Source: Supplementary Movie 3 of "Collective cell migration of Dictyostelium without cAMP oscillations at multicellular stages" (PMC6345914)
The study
The authors film the social amoeba Dictyostelium discoideum as starved cells gather into streams, mounds and migrating slugs, and follow cytosolic cAMP in living cells with a fluorescent indicator to ask how cAMP signalling relates to collective cell movement at each stage.

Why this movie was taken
It covers the stage when a mound elongates into a slug while a stream of cells is still flowing into its rear. The slug's front points toward the top of the image. Cells express Flamindo2, which becomes dimmer when cAMP rises; the strain is presumably wild-type Ax2 (not stated for this movie). Left: epifluorescence of Flamindo2 (green). Right: the same field after subtraction of images 90 s apart, to emphasise changes in brightness; the colour scale and the sign of the subtraction are not given, and cell movement may also contribute to the texture. One frame every 30 s for 20 min; the clock reads min:s. Scale bar 100 µm.

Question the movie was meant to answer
Does cytosolic cAMP change over time in the slug body and in the stream, and if so, where and in what pattern?

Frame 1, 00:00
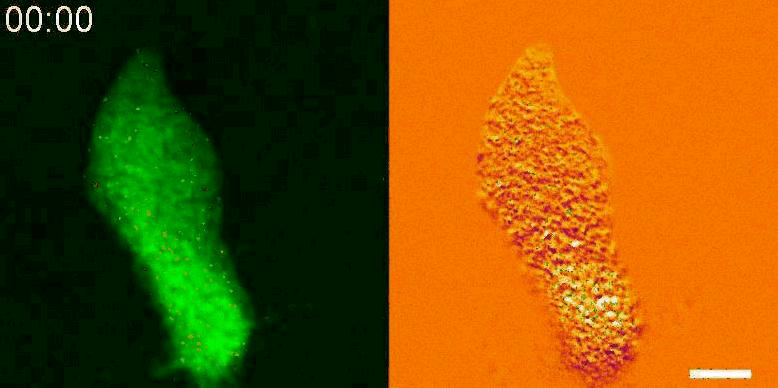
Starved Dictyostelium amoebae are building a slug here: the mound has already elongated into a body with a tapered tip, while a narrower column of cells, the remaining stream, still joins its rear. In aggregating cells, cAMP is known to act as a relayed signal. It binds surface receptors such as cAR1 and activates the adenylyl cyclase ACA, and the new cAMP is partly secreted to excite neighbours. Phosphodiesterases then clear it and the cells adapt, so pulses travel as waves every few minutes and cells move up toward their source. Whether such waves persist once cells are packed into a slug, with its tip acting as organiser, is what Flamindo2 is about to test, dimming wherever cytosolic cAMP rises.

At this moment Flamindo2 is brighter in the stream and rear than in the anterior body. That could reflect lower cAMP there, but also more indicator per cell or a thicker cell layer, so one frame cannot settle it. The 90 s difference is more informative: stream cells just behind the body show a concentrated patch of strong change, bordered rearward by change of apparently opposite sign, whereas the body shows only fine, fairly even texture, which cell movement could produce. The stream is probably mid-pulse; later frames must show whether this zone travels.

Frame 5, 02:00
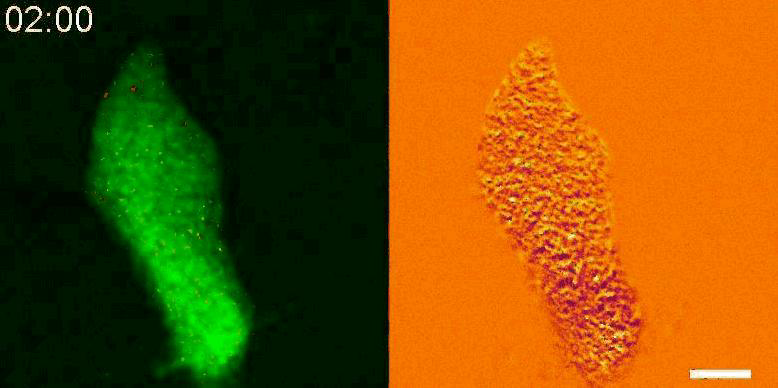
The stream cells are passing a cAMP rise rearward, cell to cell. The difference signal tracks Flamindo2's own change as later minus earlier, so the two phases can be named. The strong zone at 00:00 was Flamindo2 recovering as cAMP fell, behind a rise already at the tail; it moves into the tail by 01:00-01:30. The opposite zone following it is Flamindo2 dimming, the next cAMP rise. It appears at the rear of the body and the body-stream junction at about 00:30-01:00 and fills most of the stream by 02:00, where Flamindo2 has dropped by roughly 8-9%.

The front moves at about 100 µm per minute, while the cells creep the other way, toward the tip, at only 4-5 µm per minute in the stream. Transport of bright cells therefore cannot explain it. In aggregation streams, relay likewise spreads outward from the source and cells chemotax toward it as each wave arrives. The weak dimming at the very rear of the body suggests this pulse started there or farther forward. The rest of the body shows only fine texture, as expected from its slower-moving cells.

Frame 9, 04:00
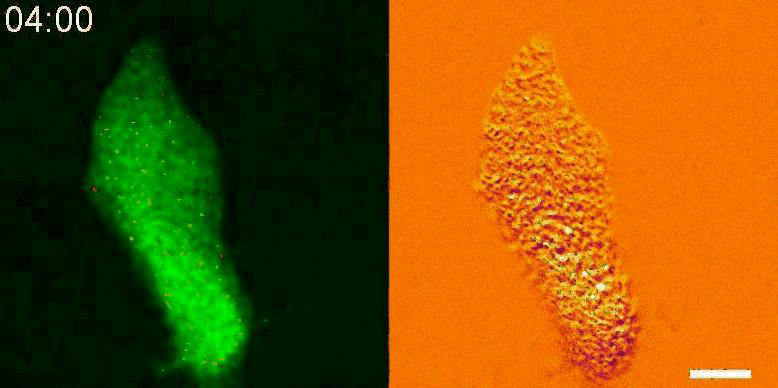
The stream cells hand the cAMP rise on to the tail and recover behind it. Flamindo2 dimming, which filled most of the stream at 02:00, is confined to the tail by about 03:30-04:00. Recovery starts at the body-stream junction by about 02:30-03:00, reaches mid-stream by 03:30-04:00, and leaves only the tail end still dimming. Mid-stream Flamindo2 regains roughly 8% between 02:15 and 04:00, so cAMP there has fallen, probably through cAR1-ACA excitation giving way to adaptation and phosphodiesterase clearance.

The stream was in a similar state at the start of the movie, so its cells repeat the cycle roughly every 4 to 4.5 minutes. One repeat is too few to call this a stable rhythm.

Recovery, like the rise before it, begins beside the body, so the pacemaker probably lies near the junction or farther forward. Most body cells still show only fine texture, with no travelling zone.

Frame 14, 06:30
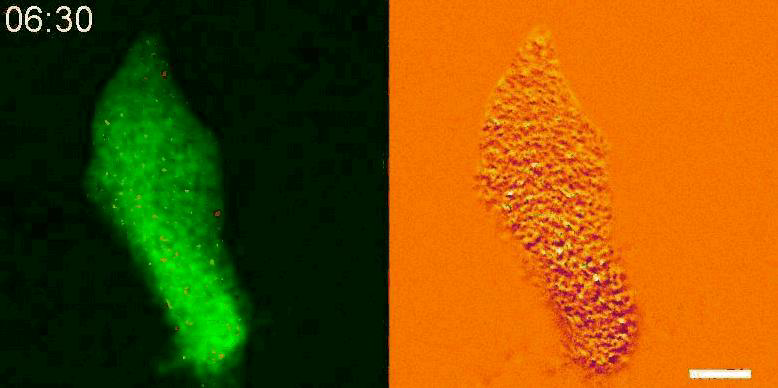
The stream cells finish one cAMP cycle and begin the next. Flamindo2's recovery, mid-stream at 04:00, sweeps to the tail by about 05:00-05:30 and fades there. Dimming, the next cAMP rise, follows it from the front of the stream at about 04:30-05:00 and fills most of the stream by 06:30. Mid-stream Flamindo2 falls by about 7% over the interval, nearly as much as in the previous rise, so the relay is still strong.

Mid-stream Flamindo2 was last at its lowest shortly after 02:00, so the interval is again a little over 4 minutes. That makes a sustained rhythm more likely, with each round of receptor adaptation and cAMP clearance probably leaving cells ready for the next. The wave still runs rearward at about 100 µm per minute.

The tip edges forward by about 10 µm, yet the body still shows no travelling zone, and this rise hardly reaches into its rear. Any pulses there are absent or too weak to resolve, so its advance is not visibly paced by waves like the stream's.

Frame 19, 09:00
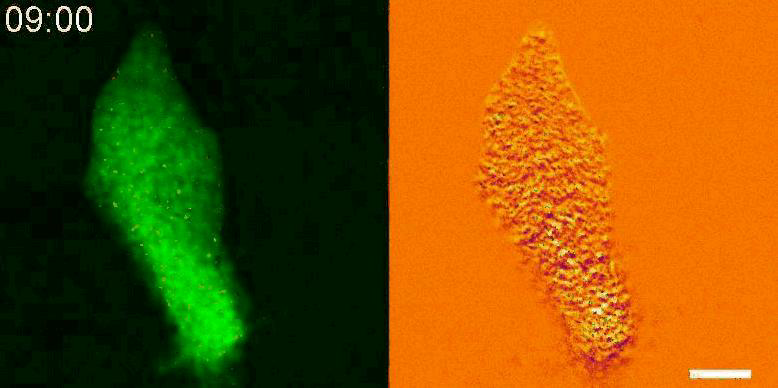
The stream cells complete another cAMP cycle, the second rise followed from its start here, and the next one is starting at the front. Flamindo2 dimming withdraws toward the tail between 07:00 and 08:30. Recovery follows it from near the body-stream junction at about 07:00-07:30 and is concentrated at the tail by 09:00. Meanwhile patches of dimming reappear in the front half of the stream.

Recovery last occupied the tail at about 05:00-05:30, so the interval is again close to 4 minutes. Repeated similar intervals make a sustained oscillator more convincing, probably because cells regain responsiveness at a similar rate after each pulse. The recovery zone travels rearward at roughly 80-100 µm per minute, like the earlier fronts.

Mid-stream Flamindo2 regains about 5%, less than the 8% of the previous recovery, so the swing is beginning to shrink. The body cells still show no travelling zone, so relay visible by this method remains confined to the stream and its junction with the body.

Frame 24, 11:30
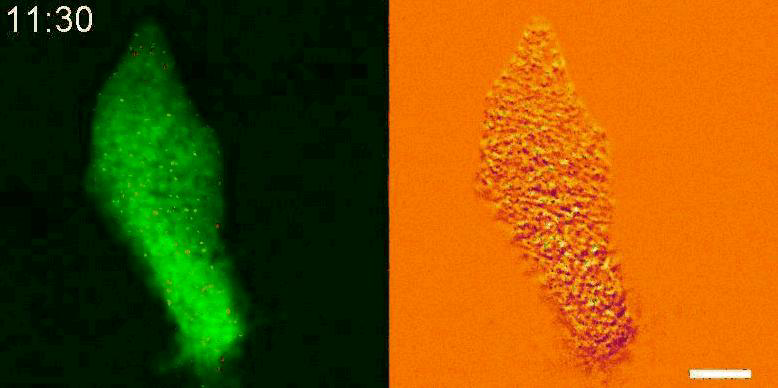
The stream cells carry a third cAMP rise rearward, and it is weaker than the two before. Flamindo2 dimming, in patches in the front half at 09:00, displaces recovery through the mid-stream and rear by about 10:00-11:00 and is strongest at the tail by 11:00-11:30. Mid-stream Flamindo2 falls by only about 3%, against 7-9% in the earlier rises. By 11:30 the dimming is easing in the front and middle, where cells are probably adapting and phosphodiesterases clearing the cAMP. Mid-stream was last at its lowest near 06:30-07:00, so the cycle is still close to 4 minutes.

The tail is also drawing in, by nearly 30 µm since the start, so part of its dimming comes from cells leaving and the layer thinning rather than from cAMP. The smaller swing in mid-stream could mean smaller pulses in each cell or looser synchrony between neighbours.

The tip advances by roughly 10 µm, while the body keeps only its fine texture, as expected from cells moving forward at about 3 µm per minute. Its forward movement continues without a resolvable cAMP wave.

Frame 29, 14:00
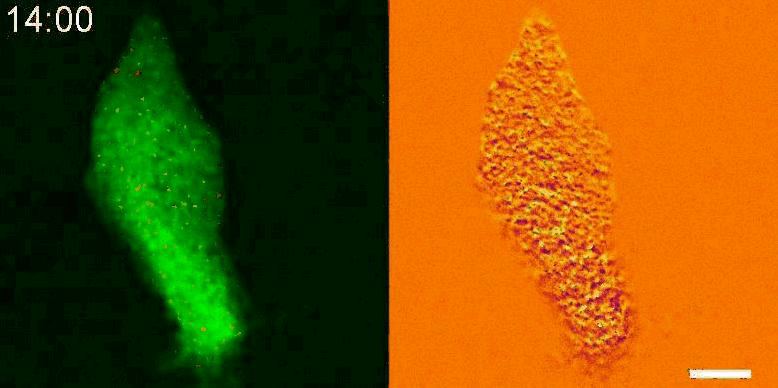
The stream cells finish their third cAMP rise and recover only slightly before dimming again, so the phases are now less distinct. Dimming still marks the tail at 12:00, then shrinks toward its extreme end by 12:30-13:00. Recovery patches take over the rear stream at 13:00-13:30, and by 14:00 patches of dimming have returned in mid-stream. Recovery last occupied the tail at about 09:00, so the interval is still about 4 minutes.

Mid-stream Flamindo2 regains only about 1.5%, compared with 8% in the first recovery followed here and 5% in the next. Averaged over many cells, the swing has therefore shrunk several-fold within three cycles. Neighbouring cells may be less well synchronised, or each pulse may be smaller; the average cannot separate these. Continued tail withdrawal also keeps the extreme end dimming whatever its cAMP.

The body cells again show no travelling zone, although the tip moves forward by about 10 µm, so the contrast between body and stream holds but is weaker than before.

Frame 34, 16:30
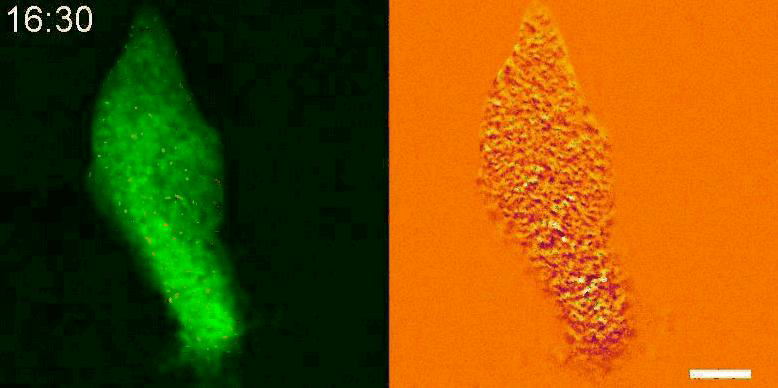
The stream cells show at most a weak fourth cAMP rise, about 4 minutes after the third. Flamindo2 dimming, patchy in mid-stream at 14:00, spreads into the rear by 15:00-15:30 and is strongest near the tail at about 16:00. By 16:30 it eases there, with recovery appearing only in scattered patches. The rearward order survives within the stream, but the rear of the body and the junction dim slightly at about 15:30-16:00 too. The front is therefore no longer sharp enough to time its travel.

Mid-stream Flamindo2 slides down by a few percent without a clear rebound. Smaller pulses, looser synchrony between neighbours, or cells leaving a thinning stream could each contribute. The tail is a poor guide by now, because it has drawn in by nearly 50 µm since the start and dims almost continuously.

Recovery-like patches persist around the body-stream junction without forming a travelling zone; cells moving through there at 4-5 µm per minute could produce them. The tip advances roughly 10 µm, so migration continues without a resolvable wave in the body.

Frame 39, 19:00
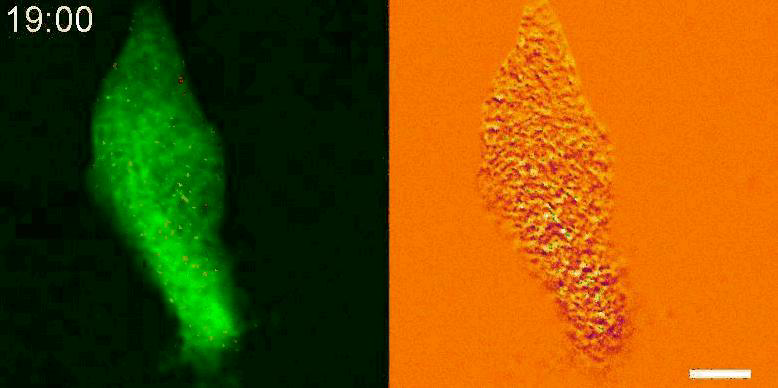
The stream cells no longer pass a clearly coherent cAMP pulse, yet they keep moving. The difference signal along the stream is a mixture of both phases. Dimming eases at 17:30-18:30, roughly when a 4-minute rhythm predicts recovery. That easing is slight and occurs nearly together in the junction and much of the body, with no solid zone sweeping to the tail. By 19:00 dimming patches are a little more evident in the rear, still interspersed with recovery. I would not time a cycle from this.

Pulses may be getting smaller, perhaps because cells are adapting or relaying less as they join the slug, or neighbours may be drifting out of phase and cancelling in the average. Indicator bleaching is an unlikely cause: the whole aggregate has lost only about 6% of its signal since the start, while the swing in mid-stream has shrunk several-fold.

The stream cells still travel forward at about 4-5 µm per minute, as they did when the waves were strong. The body keeps its fine, non-travelling texture while the tip advances 10-15 µm, so collective movement continues as the stream's wave fades.

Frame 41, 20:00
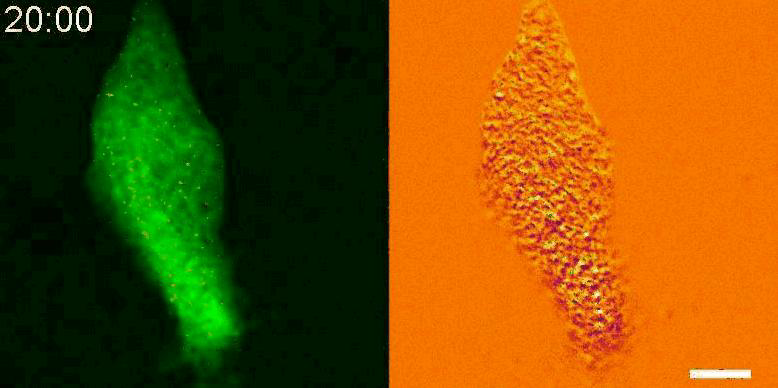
The stream cells show no new wave that can be followed as the movie ends. Flamindo2 dims slightly between 19:00 and 20:00, but it does so at the junction, in the stream and in the rear and middle of the body at nearly the same time. That lacks the rearward order of the early pulses. It falls about 4 minutes after the weak rise near 15:30-16:00, so a faint relay may persist; a small whole-field change in brightness would look the same. The tail's dimming partly reflects its withdrawal.

Across the 20 minutes, stream cells show three clear rearward cAMP rises with a period near 4 minutes and a speed near 100 µm per minute, then a weak fourth, each later one smaller. The body shows no resolvable travelling wave, yet its cells moved forward throughout and its tip advanced to the edge of view. Body cells may rely on other cues, such as cell contacts or steady gradients, or their cAMP changes may be too small or unsynchronised to see; this movie cannot distinguish these.

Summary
Starved amoebae are turning a mound into a slug while a stream feeds its rear. Stream cells relay cAMP. Known work suggests each cell senses it through cAR1, makes more through ACA, then adapts while phosphodiesterases clear it; this movie shows only the resulting Flamindo2 changes. Three clear cAMP rises start at the body-stream junction, the first reaching into the rear of the body, and sweep to the tail at about 100 µm per minute. They pass mid-stream near 02:00, 06:30 and 10:30, and a weak fourth follows near 15:00. Flamindo2's swing there shrinks from 7-9% to about 3% in the third rise, and after about 12:00 no front is sharp enough to time.

Cells move forward throughout, at 4-5 µm per minute in the stream and about 3 µm per minute in the anterior body. They therefore flow through the body's widest part, which stays nearly fixed in outline. The tip advances roughly 90 µm in 20 minutes, the tail draws in by about 55 µm, the stream narrows, and the anterior body widens and brightens. Stream cells are thus being taken into the growing slug.

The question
Yes for the stream. Cytosolic cAMP oscillates there as rearward waves with a period of 4 to 4.5 minutes, best seen from 00:00 to 12:00. The difference signal follows Flamindo2 as later minus earlier, so dimming zones are cAMP rises and brightening zones are falls. The later tail dimming is unreliable, because the tail is also withdrawing.

In the body, no zone travels. A rearward wave changing Flamindo2 by about 1% either way would have stood out; the early stream waves changed it by 3-4% either way. Smaller, unsynchronised or steady cAMP changes remain possible, and out-of-focus light from a thick body could dilute them. Absolute cAMP cannot be read.

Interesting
1. The waves run away from the body and are not seen farther forward. The pacemaker may sit at the junction, or a signal from farther forward may be too weak to see. Other work disagrees on slugs: FRET imaging reports tip-initiated waves running back at about 200 µm per minute (PMC6478855), whereas other imaging work describes cAMP waves as lost when the tip elongates (PMC9300675). Tracking single Flamindo2 cells across the junction, and uncaging cAMP on either side, would help to separate these.

2. Stream cells keep a speed of 4-5 µm per minute while their cAMP waves fade. Movement may not need large synchronised pulses at this stage, or the remaining pulses may suffice. I am confident of the forward flow but not of its guidance. Blocking relay with caffeine during this transition, while tracking cells, would test it.

3. The wave fades within about three cycles. Cells may relay less as they join the slug, or lose synchrony. Bleaching is unlikely, since the aggregate loses only about 6% of its signal, but stream thinning could contribute. Single-cell Flamindo2 traces, with a coexpressed cAMP-insensitive red protein, would decide. They would also show whether the stream's greater Flamindo2 brightness reflects lower cAMP, more indicator or a thicker layer.

